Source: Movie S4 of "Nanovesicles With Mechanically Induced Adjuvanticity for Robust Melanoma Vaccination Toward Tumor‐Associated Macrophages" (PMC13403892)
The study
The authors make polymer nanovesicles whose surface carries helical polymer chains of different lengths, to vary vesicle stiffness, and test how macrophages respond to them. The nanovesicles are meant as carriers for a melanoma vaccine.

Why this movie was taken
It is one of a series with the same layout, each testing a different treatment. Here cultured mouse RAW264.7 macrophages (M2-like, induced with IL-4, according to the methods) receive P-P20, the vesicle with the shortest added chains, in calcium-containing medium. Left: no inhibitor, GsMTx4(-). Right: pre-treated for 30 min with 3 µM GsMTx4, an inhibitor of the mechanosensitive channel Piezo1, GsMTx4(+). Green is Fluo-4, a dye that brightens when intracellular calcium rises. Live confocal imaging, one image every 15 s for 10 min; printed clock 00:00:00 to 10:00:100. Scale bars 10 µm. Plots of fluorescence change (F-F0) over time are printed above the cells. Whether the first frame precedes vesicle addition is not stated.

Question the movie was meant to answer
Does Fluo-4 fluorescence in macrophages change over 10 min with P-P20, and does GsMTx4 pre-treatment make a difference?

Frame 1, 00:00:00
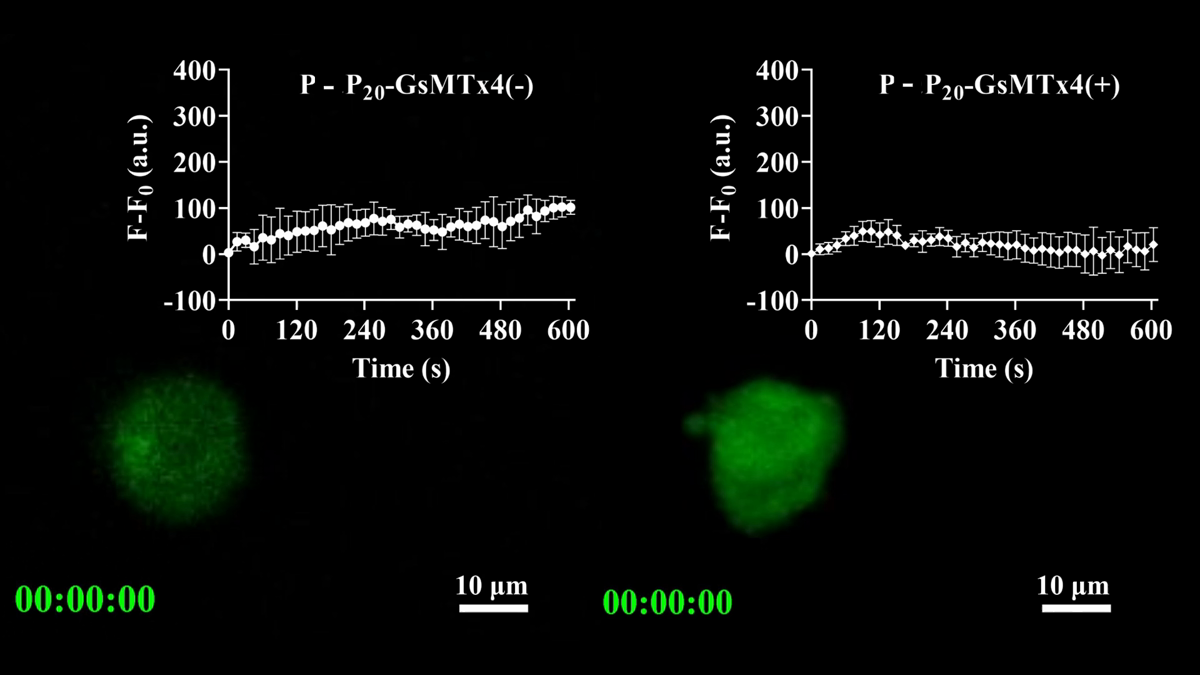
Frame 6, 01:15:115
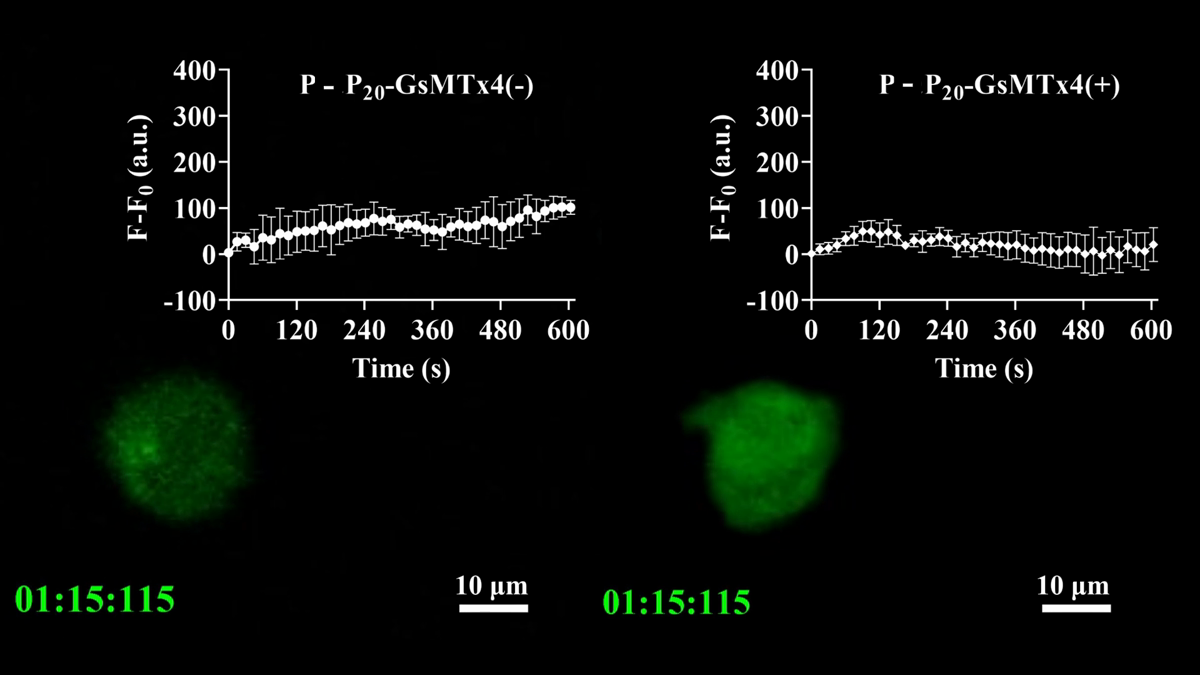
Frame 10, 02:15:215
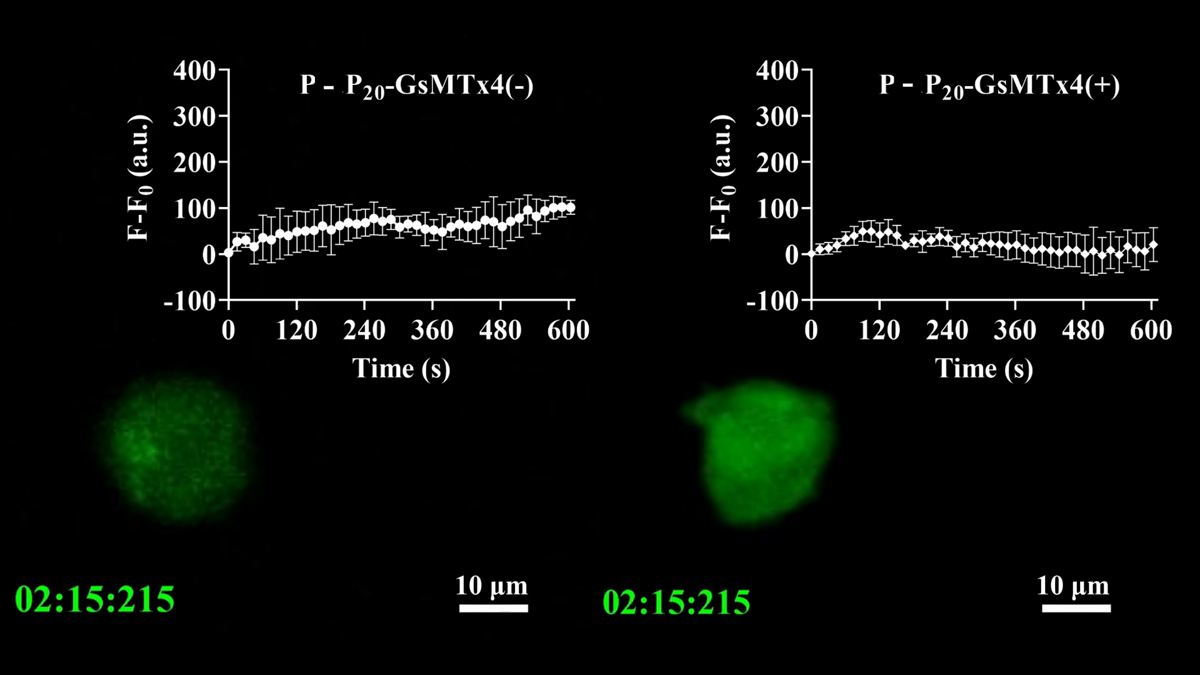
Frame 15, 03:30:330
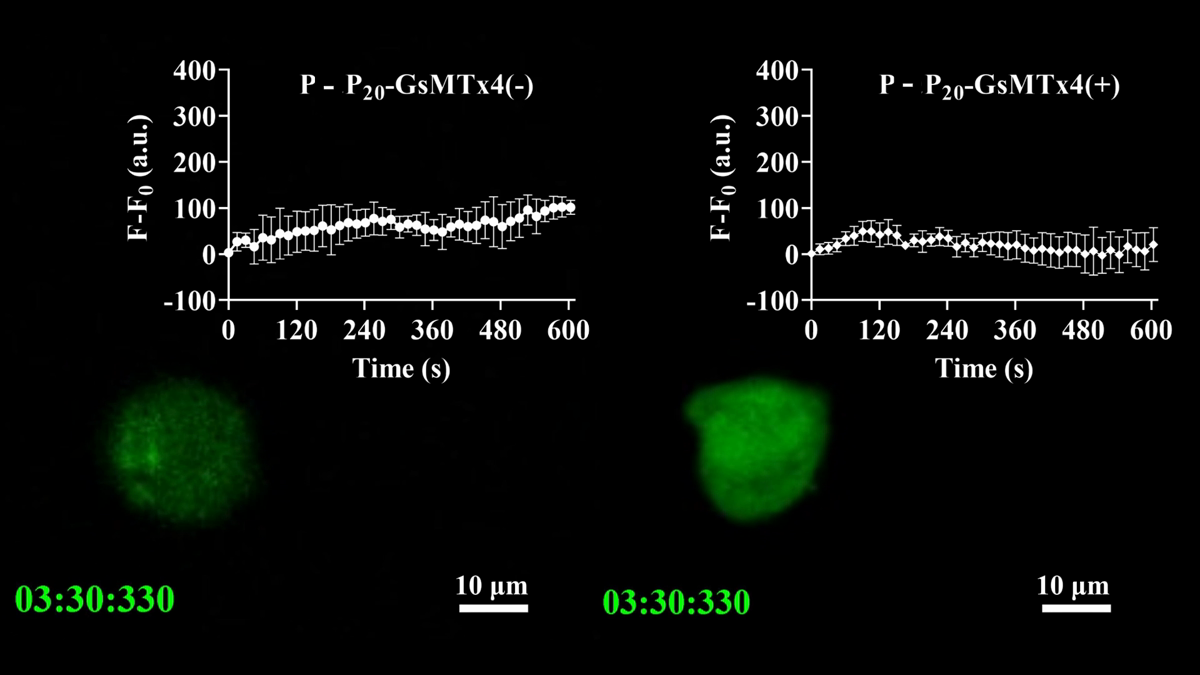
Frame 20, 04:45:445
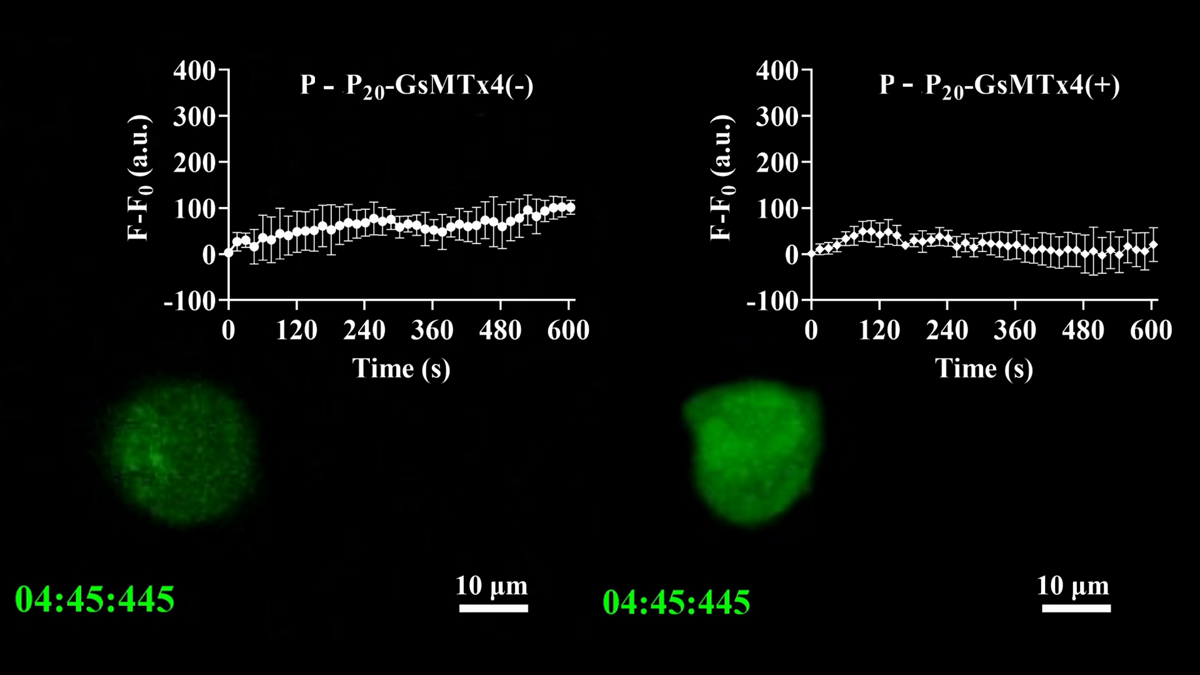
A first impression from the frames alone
GsMTx4 may lower the signal baseline rather than block a P-P20 response. In frames: the untreated average ends near 100 units and the treated average near 20. From the notes' companion PBS recording: about 20 and -60 at the end, so the inhibitor gap is almost the same without vesicles and P-P20 goes with roughly 80 extra units in both conditions. Inference: GsMTx4 may cut tonic mechanosensitive calcium entry in resting macrophages, while P-P20 adds a smaller entry or ER release that it spares. A dull alternative is that F-F0 is not divided by F0, so bleaching or dye loss would pull brighter-loaded groups down further. This changes how the left-right contrast should be read.

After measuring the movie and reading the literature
Channel blocker shifts calcium traces even without vesicles
In the printed average traces, a drug used to show that vesicles open a pressure-sensing channel lowers the calcium-dye signal about as much without vesicles as with three of the four vesicle types, so these averages are weak evidence that those vesicles act through that channel; why the drug arm drifts down is untested.

What could not be tested comes first. The cause needs single-cell F/F0, a mock-incubated control, Piezo1 loss, calcium-free medium and a ratiometric dye, and none is available. Figures 4E, 4G and S42 could not be opened. What follows concerns printed averages.

The movie asks whether P-P20 raises macrophage calcium and whether GsMTx4 prevents it. I read all twelve plots of the series. GsMTx4 lowers the mean in six of six treatments, including PBS, where there are no vesicles. At the end the gap is 69 units in PBS and 85 with P-P20; over the whole record it is 37 and 42. The P-P20 excess over PBS is 16 with standard error 15, or 21 if n is 3. P-P30 and P-P50 also match PBS within error over the whole record, so the pattern holds in three of four vesicles. PEAMP is borderline, reaching z 2.2. Yoda1 has a gap of 462, so the drug works and the arithmetic detects a block. The late increment over PBS kept under the drug is 80% for P-P20, 105% for P-P30, 93% for P-P50, 36% for PEAMP and 41% for Yoda1.

Some measurements go the other way. On the peak of the mean trace, nearest to the paper's metric, the gap is 53 with P-P20 against 21 in PBS, and 60% is retained. The PBS peak is floored near zero because that trace only falls, but a partial block of P-P20 remains possible. The P-P50 last point also exceeds PBS (z 3.3, or 2.4 if n is 3). In the displayed cells the drug arm ends lower in five of six pairs; the exception is this movie, where the treated cell brightens 18%.

The first reader's 'lower baseline' cannot be seen here: F0 was taken after drug treatment. What is seen is a drift during imaging. Tonic entry, medium-change entry, an unmatched 30 min step and dye loss are all open; simple bleaching is poor, since untreated PBS hardly falls. ER release is untested.

The paper reports marked attenuation and, in the text read, does not compare with the PBS fall. The nearest opened papers show GsMTx4 enhancing astrocyte swelling responses and raising basal calcium in leukaemia lines. Only the PBS comparison in this series is new.

Conclusion: the plotted P-P20 contrast is probably mostly vesicle-independent (65%). This weakens, but does not refute, the Piezo1 argument.

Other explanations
1. GsMTx4 cuts tonic mechanosensitive entry (first reader), about 30%. For: gap in PBS; Yoda1 response is reduced, so the drug acts. Against: F0 is taken after 30 min of drug, so a lower baseline would already be subtracted; F-F0 cannot show it. Surviving variant: moving to calcium medium or its shear evokes entry that the drug prevents. Untested.
2. The paper's reading, GsMTx4 blocks vesicle-opened Piezo1: about 30% that a real part of the P-P20 rise is blocked. For: peak-metric gap 53 against 21 in PBS, retained 60%; P-P50 last-point z 3.3; PEAMP z about 2. Against: P-P20 whole-record interaction 5, se 22; late retained 80%, against 41% for Yoda1. PEAMP, the softest vesicle, showing the most block is not what a stiffness-Piezo1 account predicts.
3. Bleaching with brighter loading in drug groups, below 15%. Against: displayed drug cells start brighter in only 2 of 6 pairs (display gain unknown).
4. ER release or another GsMTx4-insensitive entry for P-P20: compatible, wholly untested.
5. Chance or session differences: not excluded; per-plot pairing and session are not given. These explanations can combine.

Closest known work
Nearest opened: PMC13518189: in astrocytes GsMTx4 left baseline calcium unchanged and increased swelling-response peak; authors argue against Piezo1 as main direct entry route. Same: GsMTx4 data not fitting simple block. Differs: cell, stimulus, ratiometric dye, no baseline effect.
PMC12112700 (opened): GsMTx4 alone RAISED basal calcium in leukaemia lines. Same: acts without a stimulus. Differs: opposite sign, other cells.
PMC8167181 (opened passages): macrophage Piezo1 calcium on stiff substrates, ratiometric reporter; no nanovesicles.
PMC12103965 (opened passages): in strained RAW264.7, GsMTx4 took Tnf mRNA below unstrained control; not calcium.
PMC13403892 (source, opened): same data, opposite conclusion.
Left as new: only the comparison of the GsMTx4 gap with the PBS gap in this nanovesicle series. Not found in titles/abstract openings of searches 11, 12, 21, 22, 25, 26, 33, 34, 37.

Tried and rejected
- Saturation, duplicates, background shift, defocus: not found.
- My earlier statement that equality with PBS holds only late was too narrow: the gap grows with time, but P-P20/30/50 interactions stay below z 2 in all 2-3 min windows and in the whole-record mean. The P-P50 last point is an exception.
- My earlier claim that all non-agonist arms share the offset was too wide: PEAMP is not clearly equal.
- Peak metric: weakens the reading.
- The first reader's refutation test: on one displayed field per arm, F/F0 gap is 0.19 in PBS and -0.21 in P-P20. It does not meet the refutation condition, and cannot decide.
- One fractional block like Yoda1's for all stimuli: disfavoured late by slope 0.997 (se 0.078); by peaks the slope is 0.755.

